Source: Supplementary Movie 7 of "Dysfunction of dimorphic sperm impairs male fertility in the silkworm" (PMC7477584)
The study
Male silkworms (Bombyx mori) make two kinds of sperm, eupyrene (with a nucleus) and apyrene (without a nucleus). The authors use CRISPR/Cas9 to make mutants of two genes, BmSxl and BmPnldc1, and examine sperm development, sperm behaviour in the female reproductive tract, and male fertility.

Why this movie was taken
It is part of a double-mating test. A wild-type female was mated with a ∆BmSxl male and a ∆BmPnldc1 male, and the contents of her spermatheca (the organ that sperm enter after leaving the bursa copulatrix, where they are deposited at mating) were filmed. Companion movies show single matings and the bursa copulatrix. Single greyscale panel, apparently transmitted light; no fluorescent marker is mentioned. Scale bar 100 µm. The frame interval, total duration and the time between mating and filming are not stated for this movie, and no clock is printed.

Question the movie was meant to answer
After mating with both mutant males, are sperm present in the spermatheca, of which kinds, and how do they behave?

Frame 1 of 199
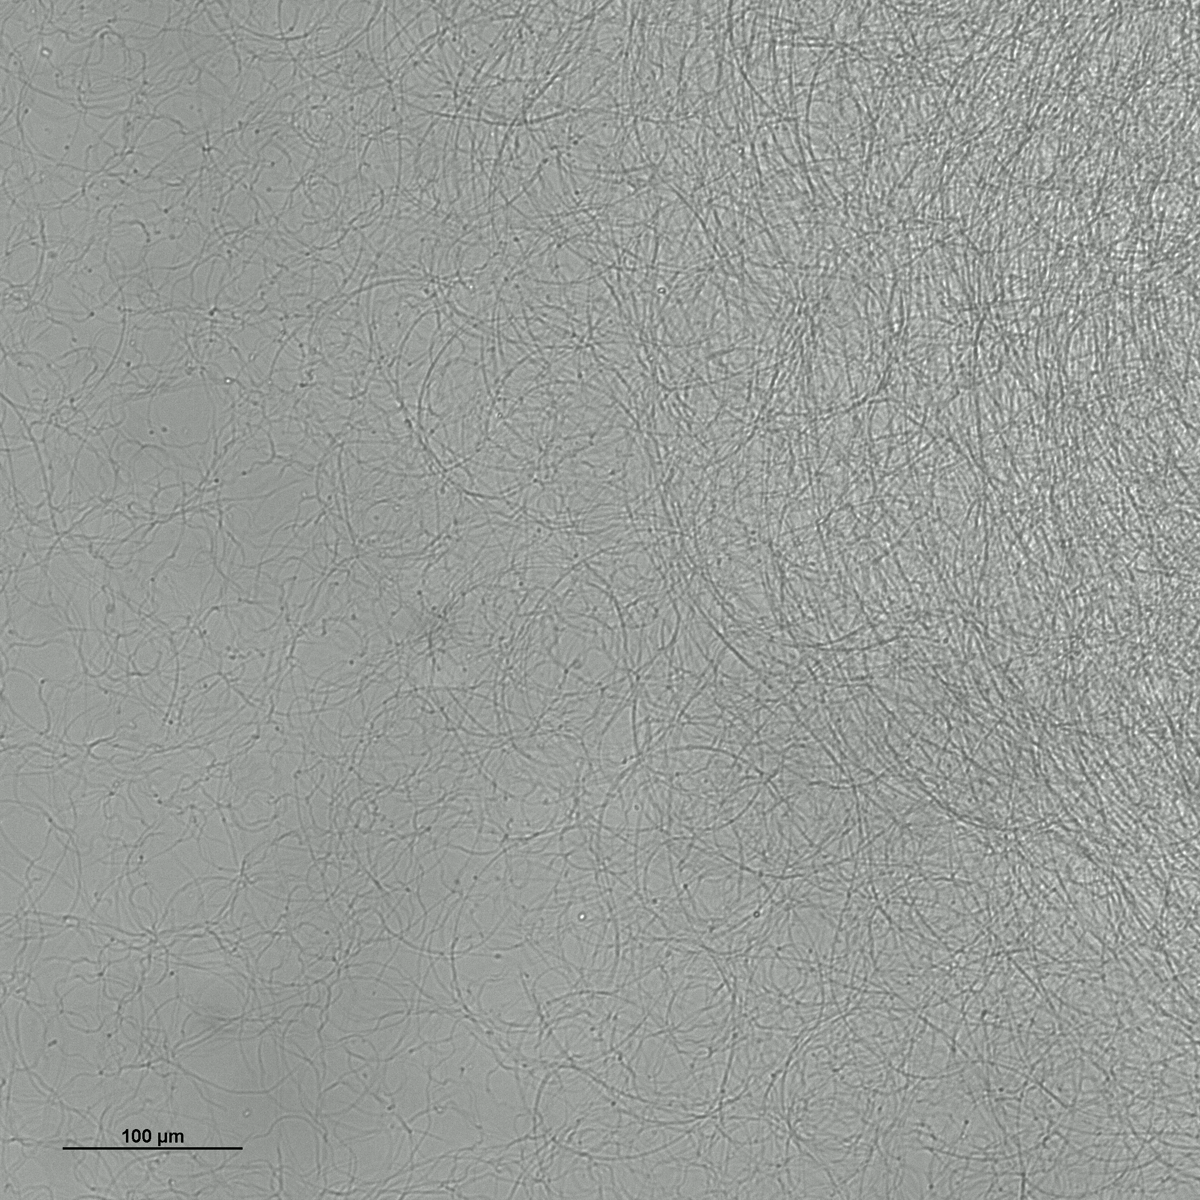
Silkworm fertilization relies on two sperm types: nucleated eupyrene sperm, which fertilize eggs, and anucleate apyrene sperm, which cannot. In other work on this moth, eupyrene sperm reach the bursa copulatrix still in bundles, separate there, and need apyrene partners to move on to the spermatheca. Males lacking Sxl fail to make working apyrene sperm, and their eupyrene sperm then do not reach the spermatheca [PMC10926456]; loss of Pnldc1 keeps eupyrene bundles from leaving the testis [PMC8970482]. Each male should therefore supply the type the other lacks, and the double mating asks whether the two ejaculates complement each other in the female.

Sperm are abundant in this spermatheca: a dense, partly aligned mat loosens into individual cells, probably where the contents spread out after the organ was opened, with no obvious intact bundles. The threads take two forms. Long, smooth arcs sweep along the mat and form broad loops, while finer, wavier threads, several ending in a small dark dot, fill the space between. In the companion movies a wild-type mating gives both forms, but a ∆BmPnldc1 mating alone gives mostly wavy, dot-ended threads. The smooth arcs may therefore be the longer eupyrene sperm, although density and preparation differ between those fields. The dots cannot be read as nuclei, since they also occur after the ∆BmPnldc1 mating. Whether the flagella are beating or merely lying in curves will have to come from later frames.

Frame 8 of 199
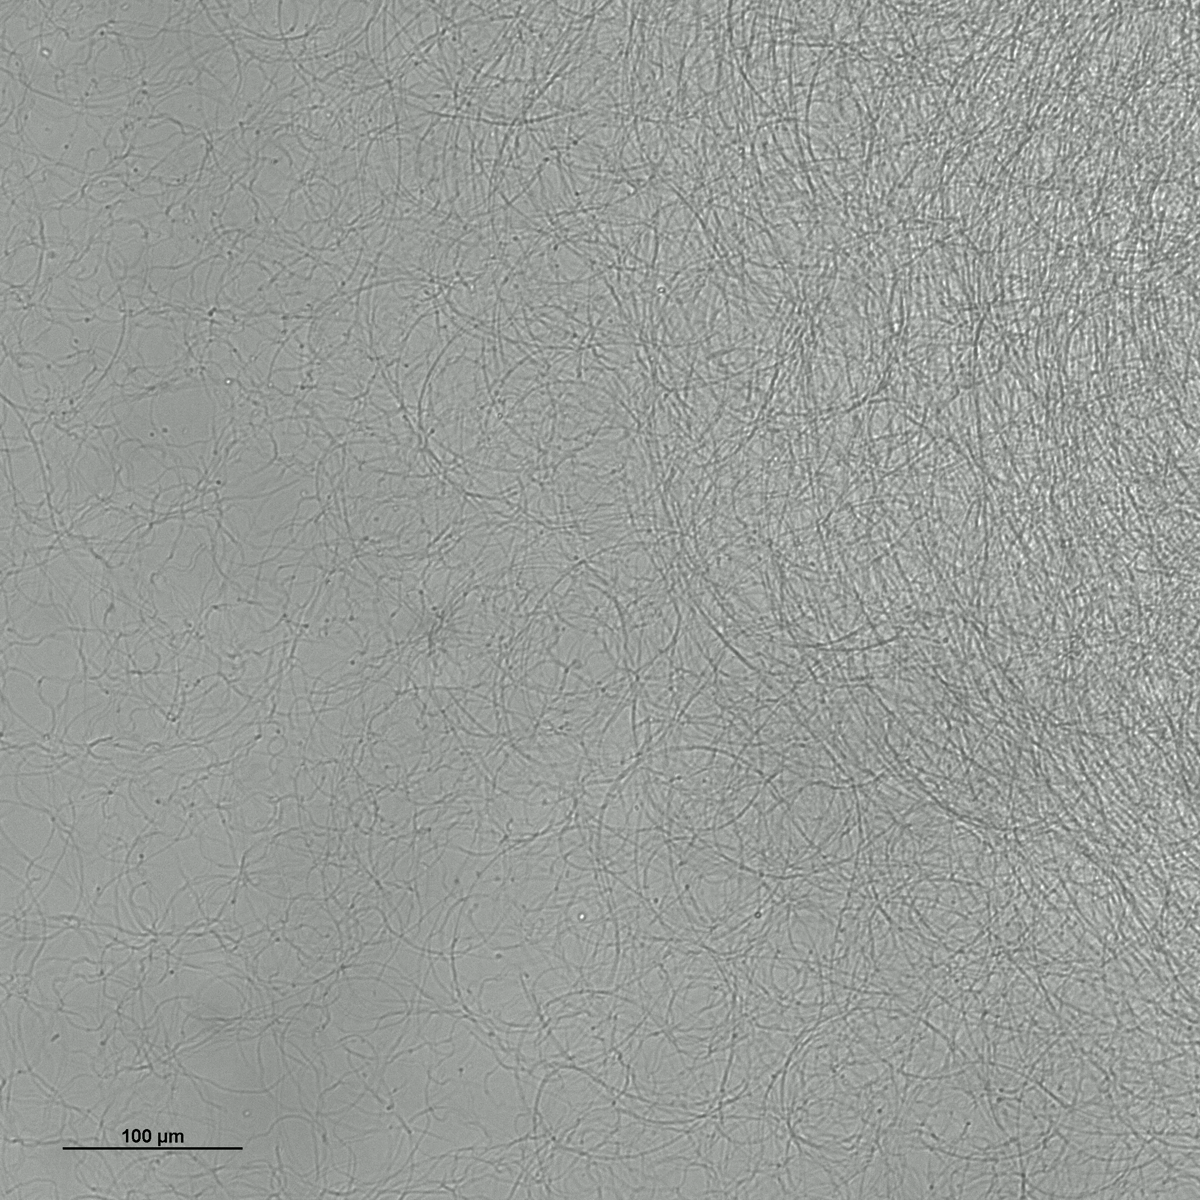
At least some of the sperm are alive and motile, which answers the question left open in frame 1. In the looser region, individual flagella take up new curves and their dark dots shift between frames, while several small particles lying among them stay almost exactly in place. Bulk flow or stage drift would tend to move everything together, so the flagella are probably bending themselves, driven by dynein motors in the axoneme. Some threads may only be pushed by active neighbours, and particles stuck to the glass would be weaker evidence against flow.

The sperm do not visibly migrate as a group. The dense mat and its long sweeping arcs keep their layout, with only small local changes, probably because crowded, entangled flagella hold one another while they flex.

Motility alone does not reveal type: in other work both apyrene and eupyrene sperm can move in the female tract. Without a frame interval, beat rate cannot be judged.

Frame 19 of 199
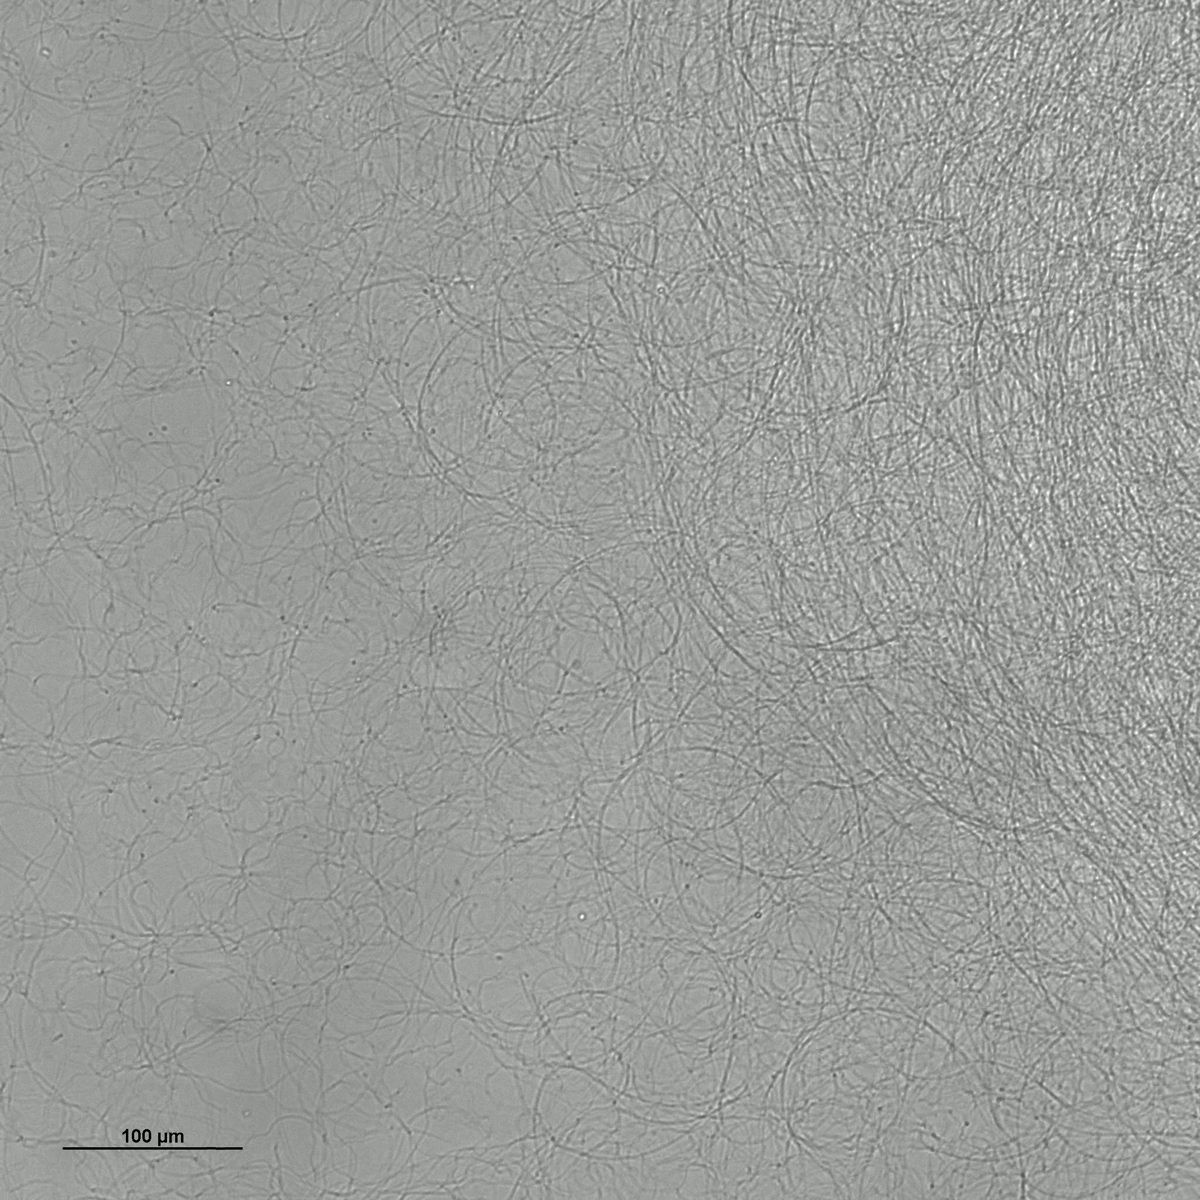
The sperm keep moving but make no visible collective headway, and local attachment may be part of the reason. In the looser region, thin flagella change their curves and small dots shift along or between them. Several points where flagella converge nevertheless hold their positions, including a small star-shaped tuft beside the mat whose radiating threads rearrange around a nearly fixed centre. Probably some sperm are caught there by their ends, stuck to each other, to secreted material or to the glass, so that bending remodels the free lengths instead of carrying the cells away. Chance crossings could explain some of the weaker hubs.

The broad loops and the dense mat also persist. A stable loop need not mean still sperm: cells could slide along a shared curved path without changing its outline, but no single sperm can be followed well enough to show this. The movement still does not separate apyrene from eupyrene sperm.

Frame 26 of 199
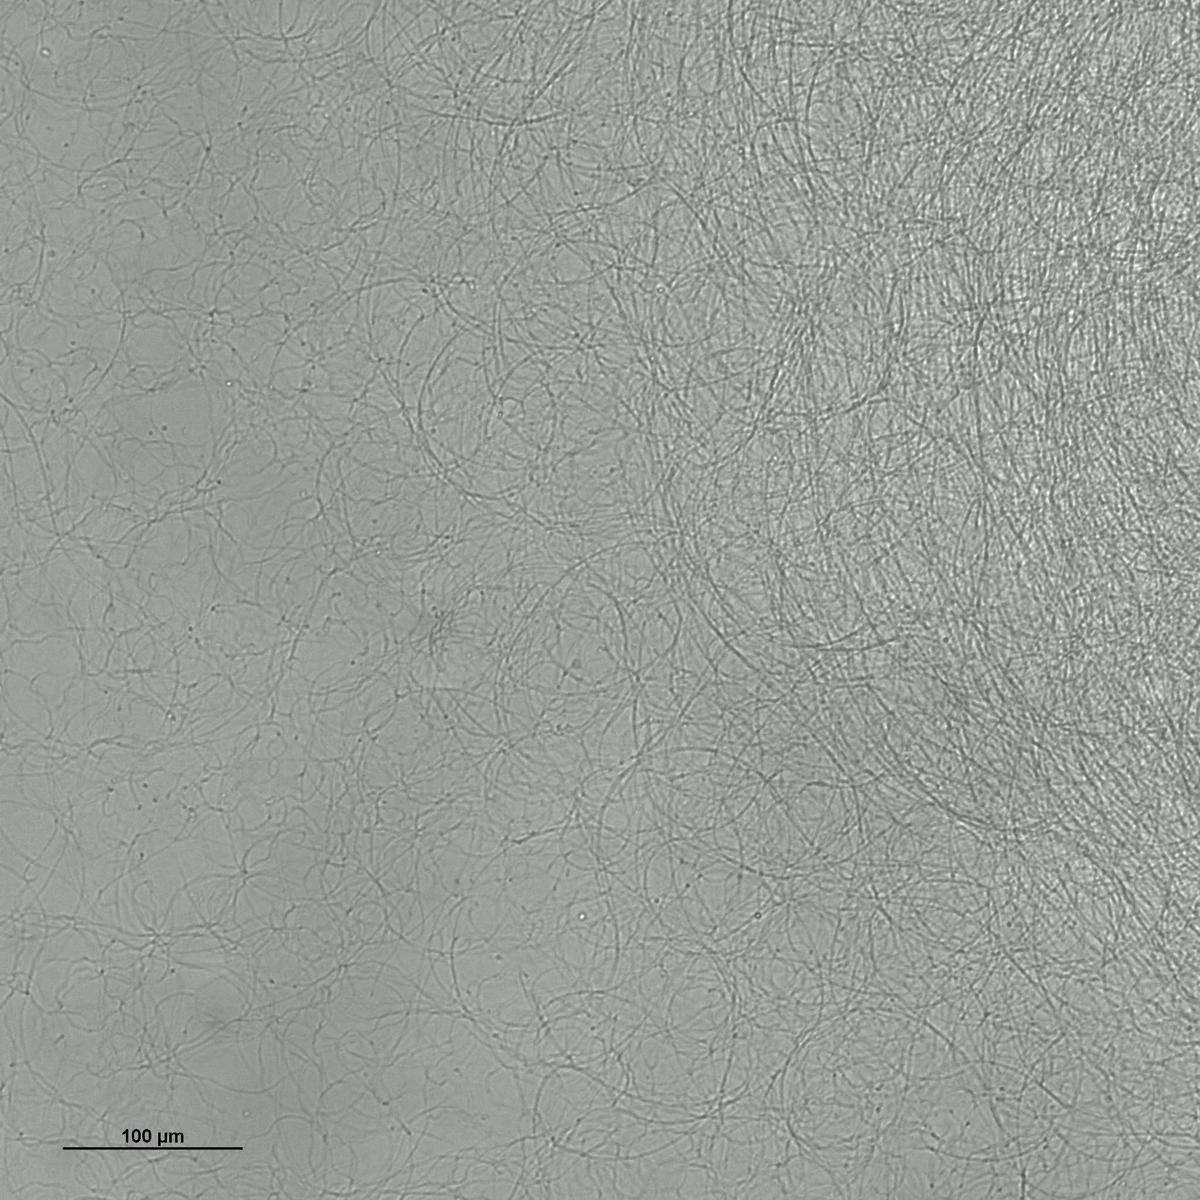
The sperm remain active but largely confined, and how much they move falls steeply with crowding. Along the lower border of the mat, fine flagella shift and change their crossings, while the thicker arcs they run beside keep their course and a round particle nearby stays nearly in place. Loose sperm outside the mat rearrange more thoroughly still. Deep in the mat, by contrast, the pattern of flagella is almost unchanged.

The border looks busy partly because many flagella overlap in each patch, so it need not mean stronger beating. Tight packing probably holds the deep cells, so that opposing bends cancel; they could also be quiescent or dead, and the frames cannot separate these. Arcs that outlast the movement of single threads are probably several flagella lying side by side, or thicker, stiffer cells. Loose alignment of this kind is not evidence of the original sperm bundles, which would be compact.

The mat neither spreads nor thins, and the star-shaped tuft stays put. Motility shows no clear rise or fall, and sperm type remains unresolved.

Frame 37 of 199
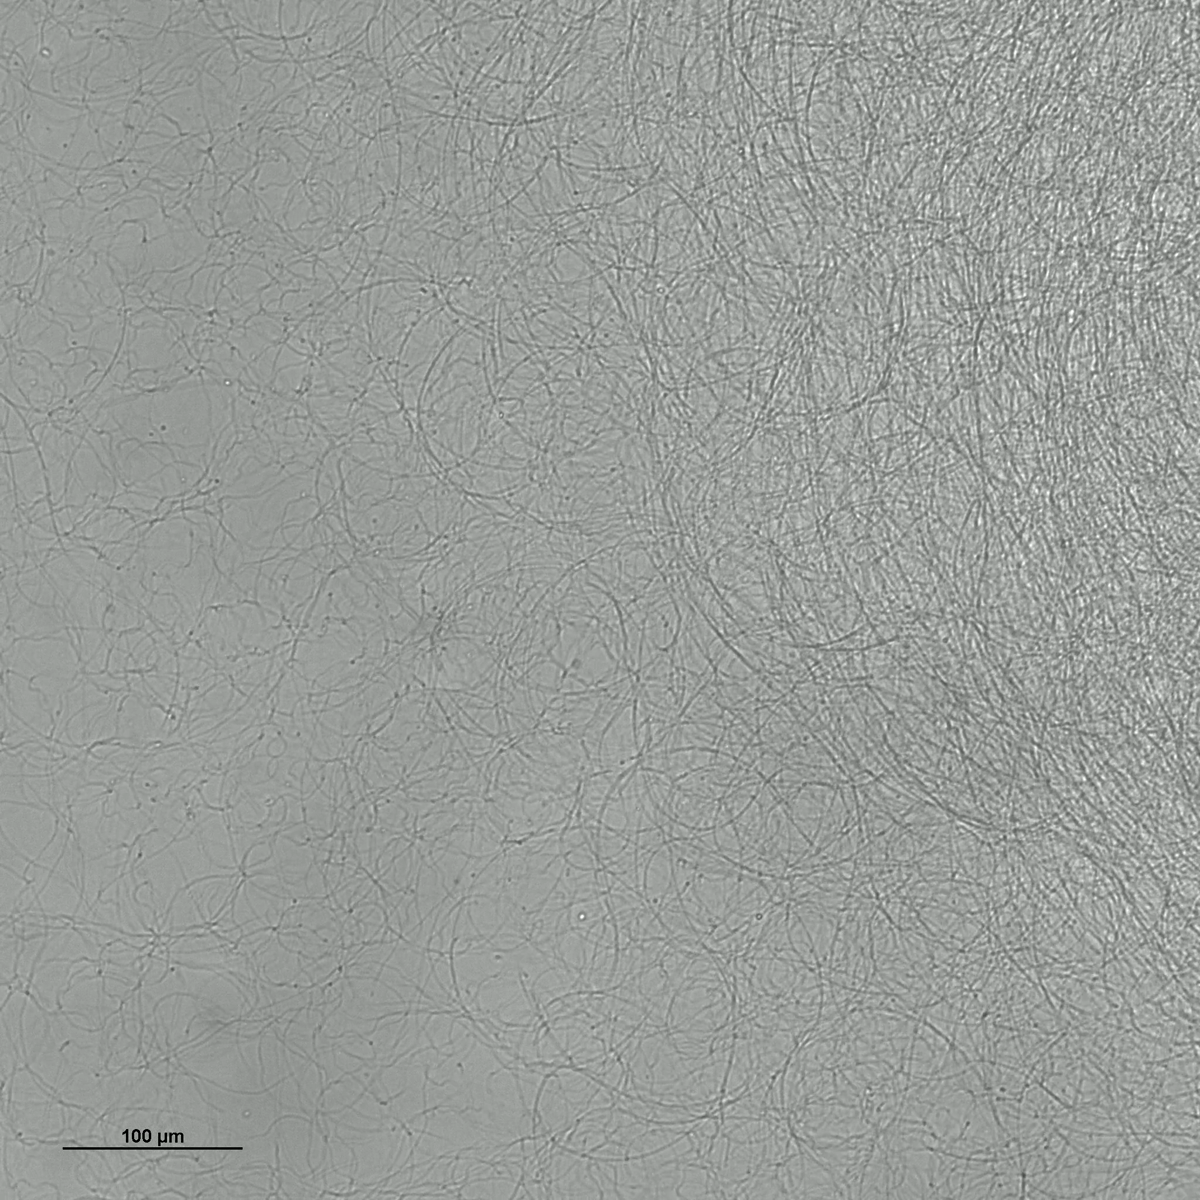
The sperm population stays in the same active but confined state: individual flagella keep bending and re-crossing, while the mat, its sweeping arcs and the fixed tuft persist. Not every loose thread is changing quickly. In the open patch of the loose region a fine thread, or two wound around each other, forms a small figure-eight with rings roughly 5 and 10 µm across, and it keeps this shape while flagella close by take new curves. Tight coiling therefore does not by itself mark a moving cell; this one may be slow, or held where it touches its neighbours. Nearby broad loops survive as well.

Continued bending elsewhere without an obvious fall in activity suggests that the axonemes still have ATP and that these cells are not becoming quiescent, although the unknown time scale limits this. The sperm neither clump further nor disperse, so crowding and local attachment still seem to balance their motility. Nothing in the movement separates apyrene from eupyrene cells.

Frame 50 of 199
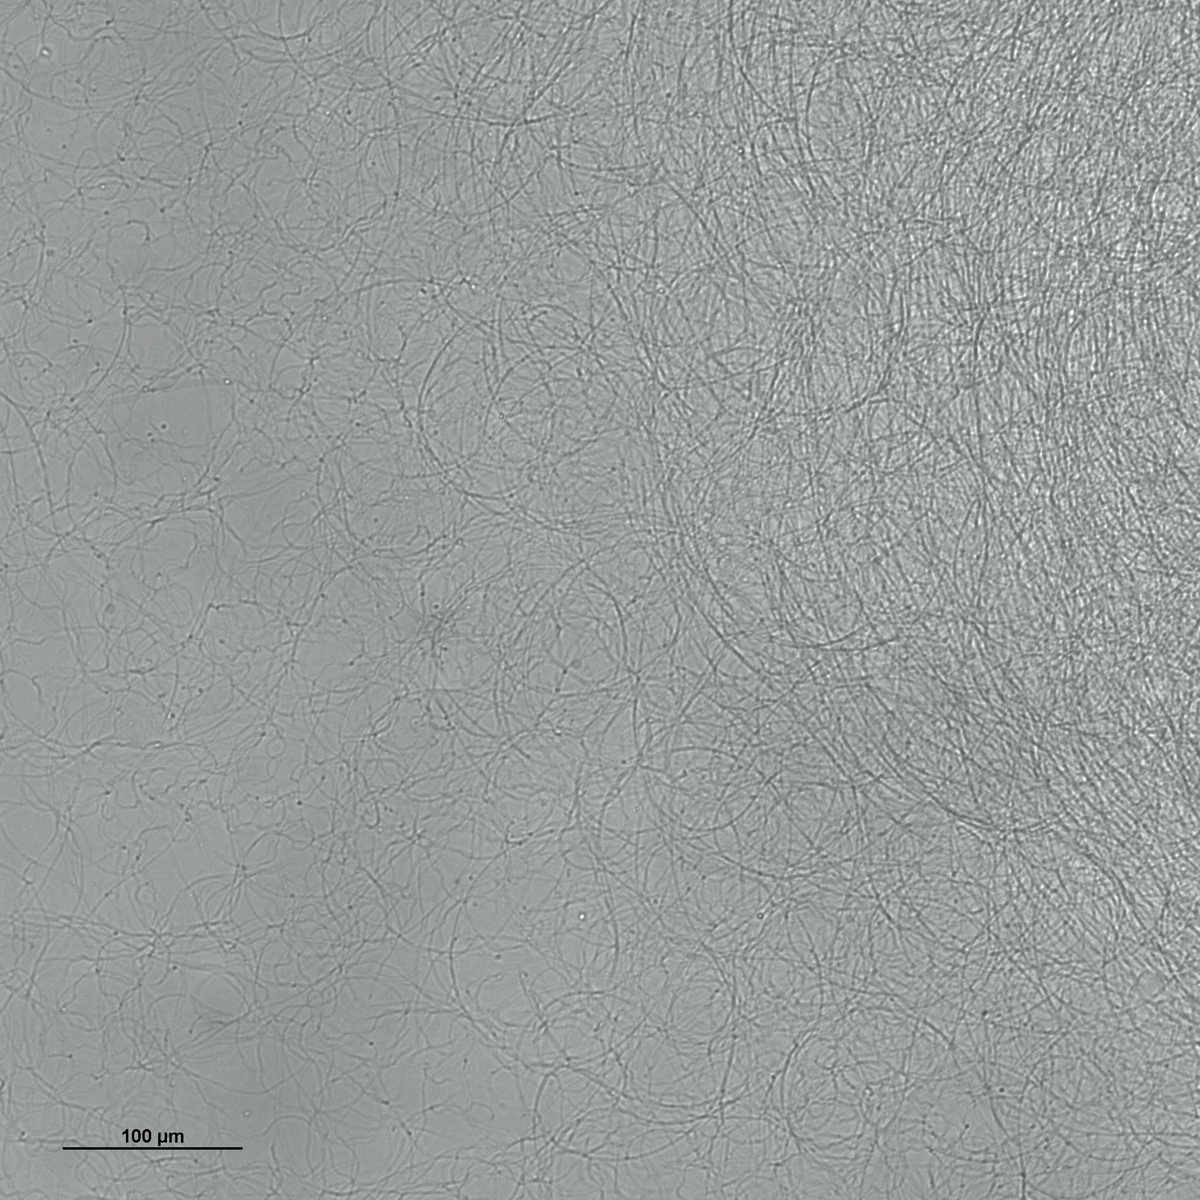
The sperm stay active without going anywhere as a population. Single flagella in the looser region take up new curves and meet at new crossings, while the tuft, the broad loops and the arcs bordering the mat remain. A sparsely occupied patch among the loose flagella also stays open. Strongly progressive, freely swimming sperm would be expected to enter such a gap over time, so its persistence fits bending by held or entangled cells better than free swimming, although the interval may simply be short.

In the mat, the fine threads between the arcs shift locally, but no coordinated displacement of neighbouring flagella is evident, so the cells are probably bending independently. Confinement in this opened preparation need not reflect how they would move inside an intact spermatheca. Sperm type remains unresolved.

